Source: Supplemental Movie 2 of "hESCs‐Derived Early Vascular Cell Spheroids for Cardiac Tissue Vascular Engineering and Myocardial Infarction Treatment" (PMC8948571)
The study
The authors derive early vascular cells and cardiomyocytes from the human embryonic stem cell line H9, combine them in hydrogels to build cardiac tissue, and also test the vascular cells in a mouse infarction model.

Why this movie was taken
It is part of the basic check on the cardiomyocytes made for the co-culture work. H9 cells were grown as a monolayer on Matrigel and taken through cardiac differentiation with small molecules that modulate Wnt signalling (CHIR99021, then IWP2). The culture is at day 12 of differentiation. No vascular cells were added. The view appears to be transmitted light with no fluorescent marker; the legend gives 10×. It is a single panel with no label, clock or scale bar visible in the frames supplied. Frame interval and real duration are not stated; about half of the file's frames are duplicates. It is not stated whether this culture had been through lactate purification. The paper does not identify the rounded clear areas or the dark specks.

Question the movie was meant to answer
What, if any, movement do the cells in the differentiated monolayer show, and where and with what timing?

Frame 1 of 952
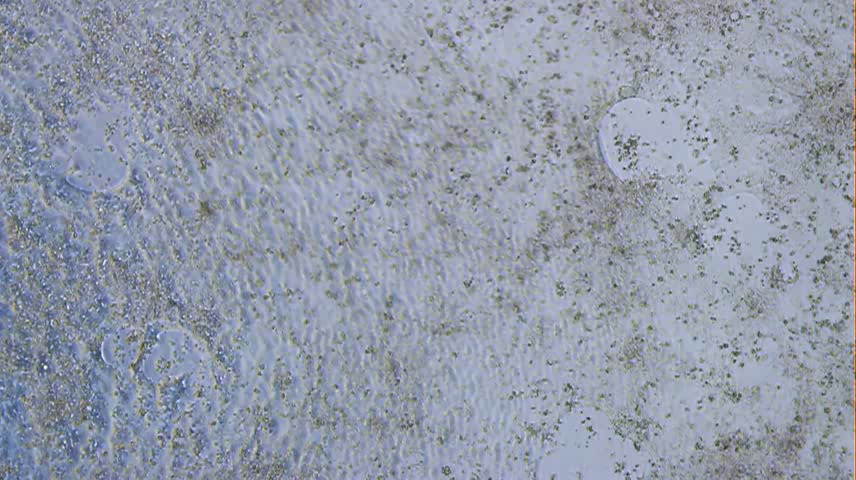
The H9 cells have formed a dense, nearly continuous sheet by day 12, packed closely enough that single outlines are hard to trace in transmitted light. CHIR99021 first activates Wnt signalling to push pluripotent cells toward mesoderm, and IWP2 then blocks Wnt secretion so that mesoderm can take the cardiac route. In other cultures made this way, cardiomyocytes usually begin beating spontaneously at about days 8 to 12. Immature cells depolarise on their own, calcium enters and triggers further release from the sarcoplasmic reticulum, and sarcomeres shorten; gap junctions pass the excitation on, so a connected sheet can contract as one, while poorly coupled patches keep separate rhythms. The movie tests whether this sheet does so, and where and when.

A single frame cannot show beating, so the contractile state is still unknown. The sheet has a rippled, cobbled texture through its middle, consistent with crowded, multilayered cells. Smooth-edged, rounded clear areas interrupt it; they may be gaps where cells have retracted or fluid-filled blisters beneath the sheet. The many dark specks, single and clumped, are probably dead cells and debris, common after this differentiation. Those resting on the sheet could serve as passive markers of any contraction beneath them.

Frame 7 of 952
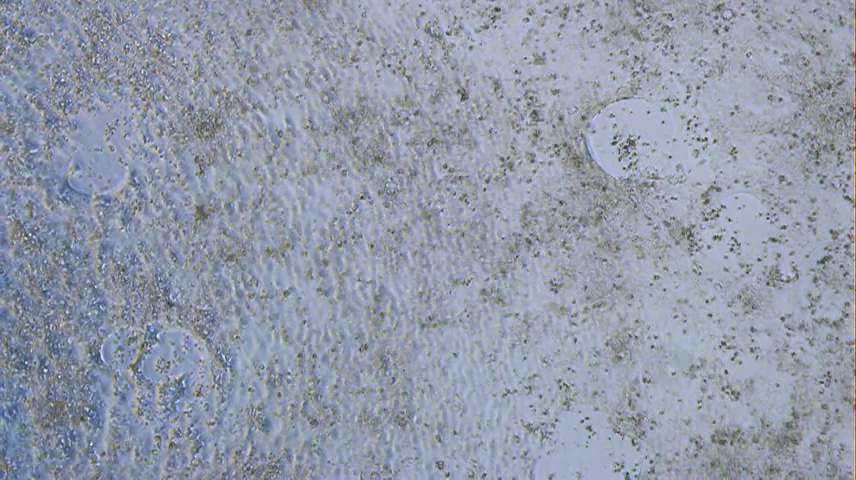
The central part of the sheet is moving actively, most likely as part of a cardiomyocyte beat. Within six file frames the near margin of the large upper clear area is drawn toward the sheet's middle, with the specks behind it. Stage drift would carry everything equally, but specks inside the clear area, specks just beyond it and the clear areas at the opposite side barely move.

The motion is not simultaneous. Tissue between the middle and the opposite clear areas is already turning back by frame 7, while the margin is still retreating. The stroke was therefore probably under way when the movie began, and the margin follows late, either excited through gap junctions or pulled by its neighbours. Over these frames the margin travels farther than specks deeper in the sheet, so the tissue between shortens while the clear area widens. That fits sarcomere shortening pulling on a weakly anchored edge, but a strip stretched earlier would also shorten on recoil, so the return stroke is needed. Specks staying put as the margin slides past them modestly favours a gap over a blister. One stroke gives no rhythm yet.

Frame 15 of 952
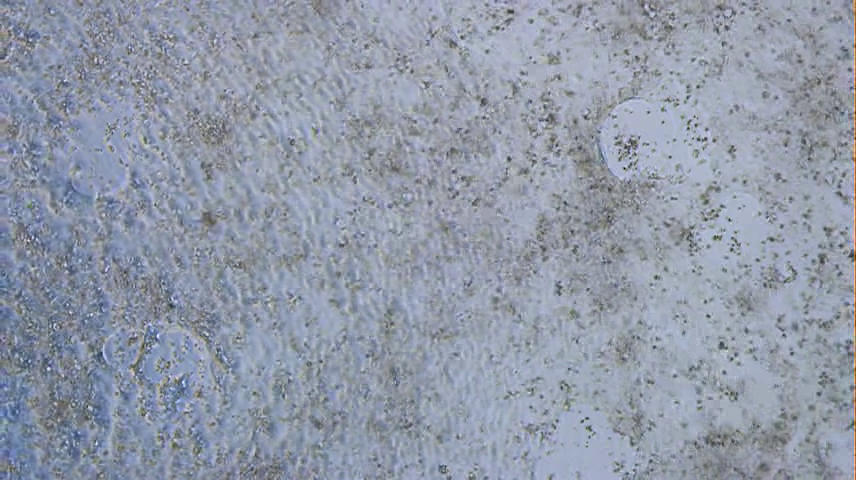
The sheet reverses direction, so the earlier stroke was not lasting retraction, and a back-and-forth cardiomyocyte beat becomes more likely. Specks in the middle travel toward the upper clear area, mostly obliquely and fastest at the start (frames 7 to 9). The margin follows at a steady pace to about frame 13, then slows, and the clear area narrows again. Specks within it stay put, and tissue bordering the lower clear area shifts little, so this is local tissue motion.

A decelerating return fits relaxation, with calcium pumped back into the sarcoplasmic reticulum and out of the cells while stretched matrix recoils. Some mid-sheet specks travel farther than the margin, so the strip between shortens. That need not mean contraction there, because a strip stretched by the earlier pull would shorten as the middle lets go.

Meanwhile tissue beyond the upper clear area, most clearly in the lower corner on that side, swings toward the middle, is farthest at about frames 11 to 13, and then turns back. One region moves in while another lets go, which favours contraction passing across the sheet over a single simultaneous twitch. Rhythm requires a repeat.

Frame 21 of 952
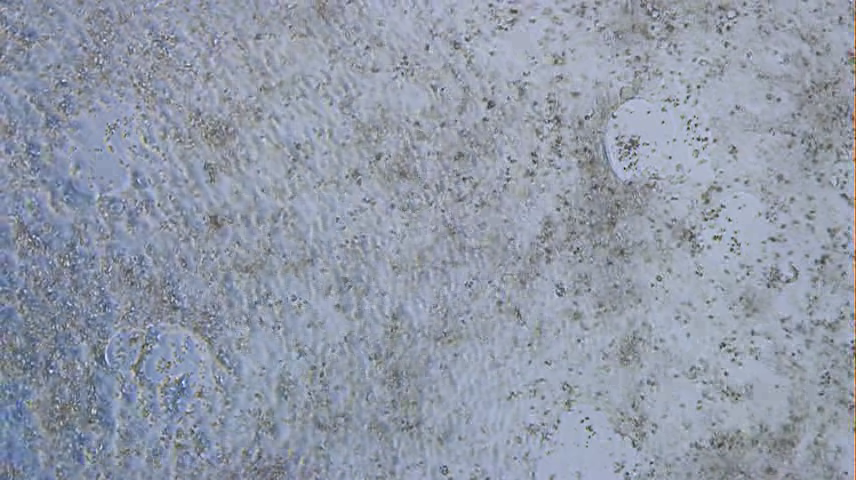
The sheet keeps travelling toward the upper clear area and settles, completing one slow return. The margin creeps by ever smaller steps and is nearly still by frame 21, narrowing the clear area, while specks inside it stay put. Specks between the middle and the opposite clear areas, which had almost paused by frame 15, move again at a steady creep, so their return comes in two phases. The lower corner beyond the upper clear area finishes its own return over the same frames, and tissue around the opposite clear areas shifts slightly, so the motion reaches across much of the field.

A two-phase return is harder to explain by a single relaxation dying away. Staggered release is more likely: part of the sheet lets go first, and the rest of the recoil probably waits until later-moving tissue has let go too. Specks in the upper middle and toward the opposite side move about as far as the margin, so much of this tissue is probably being carried, with the force arising elsewhere. Tissue bordering the lower clear area moves less. No complete cycle has repeated, so rhythm remains unknown.

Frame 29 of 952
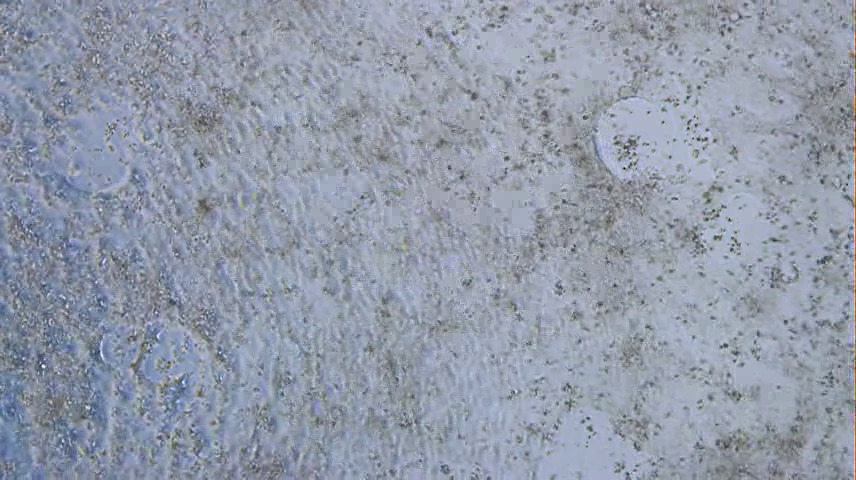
The sheet makes a second rapid stroke away from the upper clear area, which strengthens the case for repeated cardiomyocyte beating. It begins on the far side: tissue beside the opposite clear areas sets off at about frames 21 to 23, the middle gathers speed from 25 to 27, and the margin retreats only after about 25. At frame 29 the margin is roughly half as far back as in the first stroke and still moving, slipping past specks that stay in place inside the clear area. This abrupt start from near rest, after a slower return, favours active sarcomere shortening for this direction and relaxation for the return, though a calcium or voltage signal would be needed to prove it.

Specks in the middle travel obliquely and farther than the margin, while the opposite clear areas move little. The tissue between middle and opposite side therefore shortens, and the strip behind the margin is stretched. The main pull probably lies toward that opposite side, with coupled neighbours dragged along. The sheet at frame 29 matches its state at frame 3, so this beat took about 26 file frames; one interval cannot establish regularity.

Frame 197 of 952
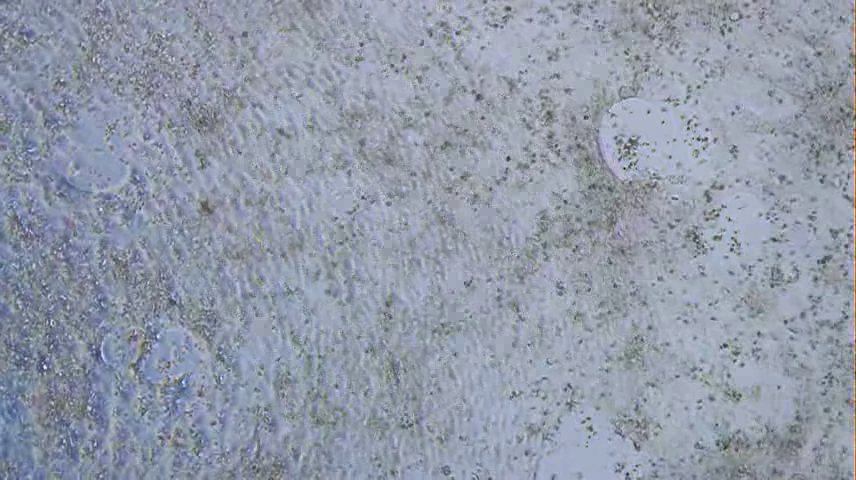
The cardiomyocyte sheet keeps beating and shows no lasting change, as expected of spontaneously paced, coupled cells. Its clear areas keep their size and place, so many contractions have neither torn the sheet further nor peeled it off.

One cycle shows a fast stroke and a slow return. The margin of the upper clear area retreats between about frames 167 and 175, recovers half the distance within about four file frames, then creeps back to rest by about 193 and is being pulled away again at 197. This asymmetry further supports sarcomere shortening away from the clear area, then relaxation as calcium is cleared and the stretched sheet settles.

Middle specks again outrun the margin, while tissue bordering the lower clear area and the opposite clear areas themselves barely move, so the same tissue probably pulls each time. Strokes recur about 28 file frames apart, against about 26 for the first beat; uneven frame timing may explain that small difference, and no rate in seconds follows.

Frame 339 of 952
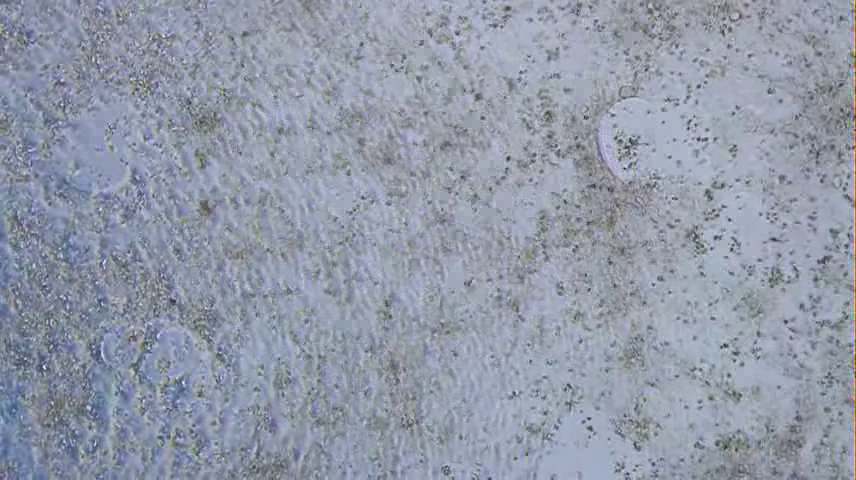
The cardiomyocyte sheet is still beating in the same place, direction and manner, so pacemaking, coupling and attachment appear stable. The clear areas keep their shape and position between beats, with no sign of progressive tearing or detachment.

In this cycle, the margin of the upper clear area is already retreating at frame 311 and reaches its farthest pull by about 315 to 317. It recovers almost half the distance by 321, creeps to rest by about 335, and is pulling away again at 339. The quick start and long tail of the return repeat, as expected if force falls rapidly when calcium is cleared and the stretched sheet then settles viscoelastically. Middle specks again travel farther than the margin, while tissue bordering the lower clear area moves little, so force and anchorage probably stay unevenly distributed.

This beat takes a little over 28 file frames, close to the earlier spacing. That suggests fairly regular pacing.

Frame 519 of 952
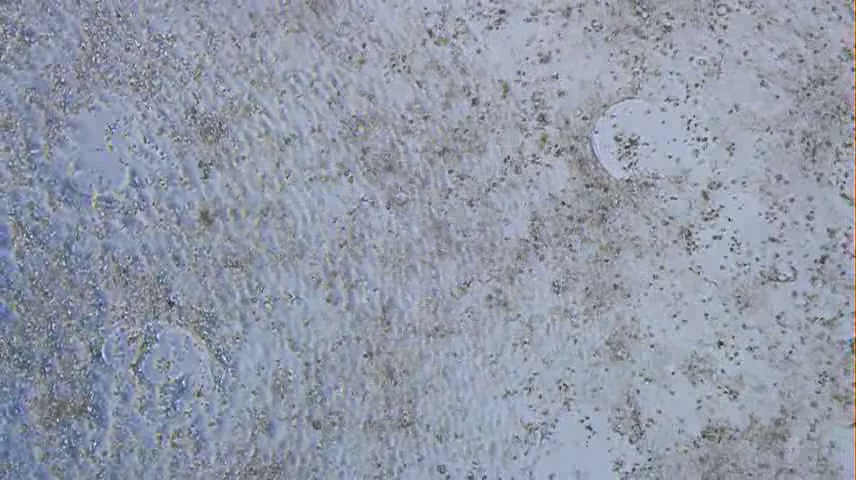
The cardiomyocyte sheet is beating with the same strength, and its clear areas keep their size and place, so contraction and anchorage have held over many more beats. The margin of the upper clear area rests at about frames 505 to 507, retreats by 509, is farthest near 515 and has partly recovered by 519. It is slightly less recovered than at 491, so the cycle is now nearer 29 file frames than 28; pacing is regular but may be lengthening a little.

The motion is not simultaneous. By 509, a dark speck in the tissue between the middle and the opposite clear areas has made about two-thirds of its displacement across the margin's line of motion, while the margin has barely moved. That speck is farthest crosswise near 511 and well into its crosswise return by 515, when the margin peaks. The beat therefore probably starts nearer that side and reaches the margin later, through slow gap-junction conduction or delayed mechanical pulling; transmitted light cannot separate these. Tissue bordering the lower clear area still moves little.

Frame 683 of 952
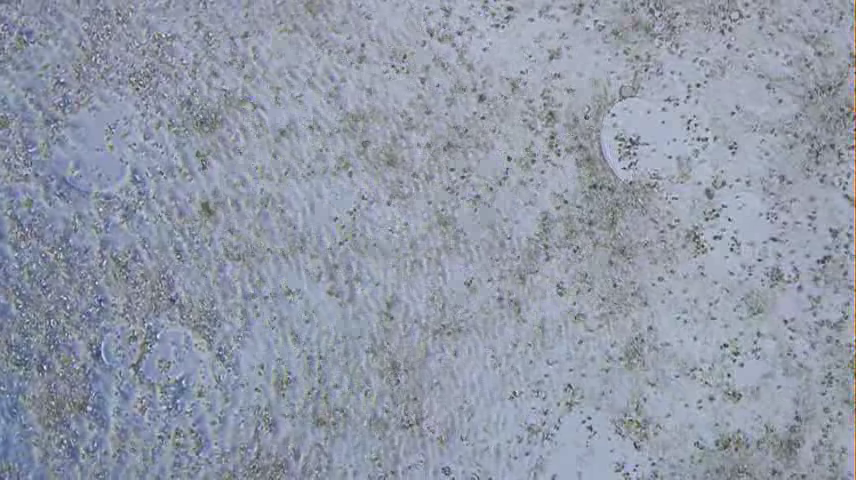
The cardiomyocyte sheet keeps the same strength of beat, with no sign of fatigue, tearing or detachment, so coupling and anchorage remain stable. The upper clear area's margin is retreating at frame 655, farthest at about 659 to 661, recovers quickly to 669 and creeps to rest near 679. It is retreating again by 683, a cycle of about 29 file frames.

The order of movement repeats as well. The dark speck between the middle and the opposite clear areas is at its full crosswise displacement at 655 and starting back crosswise by 659, while the margin covers the last part of its retreat. If only the early region pulled, the margin should begin returning with it, allowing for viscous lag. Continued retreat therefore modestly favours a second, later-contracting group of cells, probably excited through gap junctions from the same side each time. Voltage or calcium imaging would be needed to confirm that. Middle specks again outrun the margin, while tissue bordering the lower clear area moves less than half as far.

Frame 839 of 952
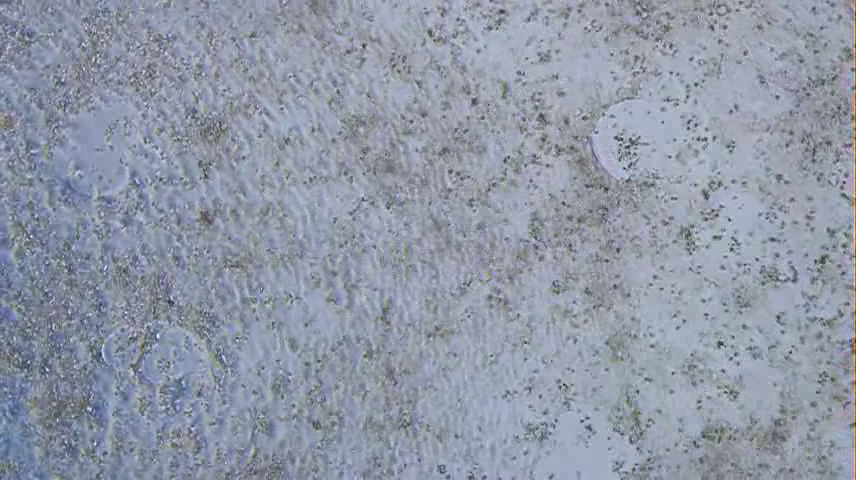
The cardiomyocyte sheet is still beating with the same pattern and strength. At matching phases (683 and 829) the margin of the upper clear area and the dark speck between the middle and the opposite clear areas return to nearly the same places, so many beats have produced no visible tearing, detachment or lasting contracture.

The margin rests near frame 825, is farthest back at about 835 and has recovered about a third of the way by 839. That is earlier in its recovery than at 811, so this cycle takes a little over 29 file frames, about 5% longer than the early 28. The rapid stroke itself takes as long as before, so slightly slower pacing is more likely than a change in frame timing alone.

The early speck is about three-quarters of the way along its crosswise path at 829, when the margin has only started. By 839 it is almost back crosswise, though still displaced along the margin's line. Finding this order in a third sampled cycle suggests that excitation repeatedly enters from the same side, perhaps from a pacemaker outside the view, although viscous lag may contribute to the margin's delay. Tissue bordering the lower clear area again moves much less than the margin.

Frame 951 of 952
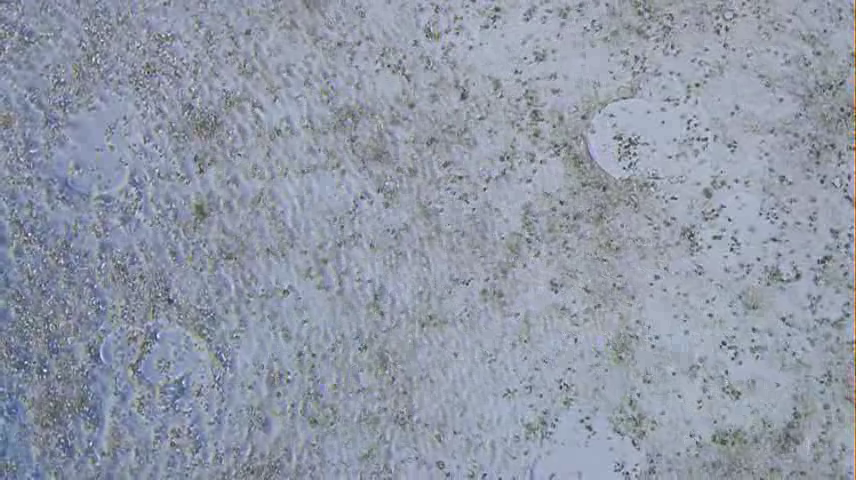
The cardiomyocyte sheet ends the movie still beating in the same place and manner. The margin of the upper clear area returns until about frame 943, starts retreating by 945 and is almost fully pulled back at 951, close to its position at 923. The rests near 335, 505, 679, 825 and 943 fit about 29 file frames per beat. Beats now take a little over 29 file frames against about 28 near the start, so pacing is regular but has slowed slightly. Middle specks again outrun the margin, and tissue bordering the lower clear area moves much less.

The dark speck between the middle and the opposite clear areas follows a loop. It sets off obliquely, is farthest crosswise near 947, and reaches its farthest along the margin's line by about 949 to 951, when the crosswise part is already recovering. Pulls in two directions that peak at slightly different times favour staggered contraction of coupled regions over viscous lag alone, although uneven anchorage could contribute. Transmitted light cannot show the excitation itself.

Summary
Day-12 H9-derived cells form a connected, contracting sheet without added vascular cells, most likely driven by spontaneously active cardiomyocytes. In such cells, depolarisation admits calcium, sarcomeres shorten, and gap junctions spread excitation. Here, each beat pulls the near margin of the upper clear area toward the middle of the sheet. The margin then recovers quickly at first and creeps to rest, consistent with calcium removal and viscoelastic recoil. Frame 21 shows the tissue near rest and frame 951 shows almost full pull.

The sheet repeats this without missed beats, about 33 cycles in 951 file frames, and the margin travels the same distance each time. Beats lengthen smoothly from about 28 file frames early to a little over 29 late, roughly 5%, at every place followed. The fast stroke keeps its length, so slightly slower pacing is more likely than frame timing alone. The first stroke was already under way at frame 1. The clear areas keep their positions, with no visible tearing, detachment or lasting contracture.

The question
The movie answers this partly: clearly for the presence, location and regularity of movement, but not for absolute rate or cause. The sheet moves rhythmically, most strongly in its middle, where tissue travels about one and a half times as far as the upper clear area's margin. Tissue bordering the lower clear area moves much less, and specks inside the upper clear area stay put, excluding stage drift. Tissue beyond that clear area also moves, chiefly in the corners, but later in the beat. Frames 1–29 show stroke, return and second stroke; 169–197, 311–339 and 923–951 sample later cycles; the kymograph links them. Without a frame interval, beats per minute cannot be given. Cardiomyocyte contraction is the best explanation, but transmitted light shows neither cell identity nor excitation.

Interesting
First, the beat crosses the sheet in a fixed order. Tissue around the opposite clear areas sets off first, the middle peaks about four file frames before the upper margin, and the far corners peak about six after it, as the margin returns (first seen in frames 7–15; the leading order also in 505–519, 655–669, 825–839). Excitation may enter from that side and spread. I am confident of the order, less of the cause: the strip behind the margin is stretched during the stroke, so mechanical pulling contributes, and in other human cardiomyocyte sheets contraction order did not always match electrical order [PMC7511828]. Voltage or calcium imaging, with and without a gap-junction blocker, would test this.

Second, the dark speck between the middle and the opposite clear areas follows a loop, its crosswise motion peaking and recovering before its motion along the margin's line (rest at 21, mainly crosswise at 683, crosswise part recovering at 951). Differently aligned cell groups may contract in turn. The path is clear; the cause is uncertain because uneven anchorage could bend it. Displacement mapping, then sarcomere staining of the same field, would help.

Third, the upper clear area has a mobile edge but stationary specks inside, suggesting a gap with a weakly attached border rather than a blister. My confidence is modest. Confocal sections with membrane and matrix labels, plus traction-force imaging, would distinguish them.

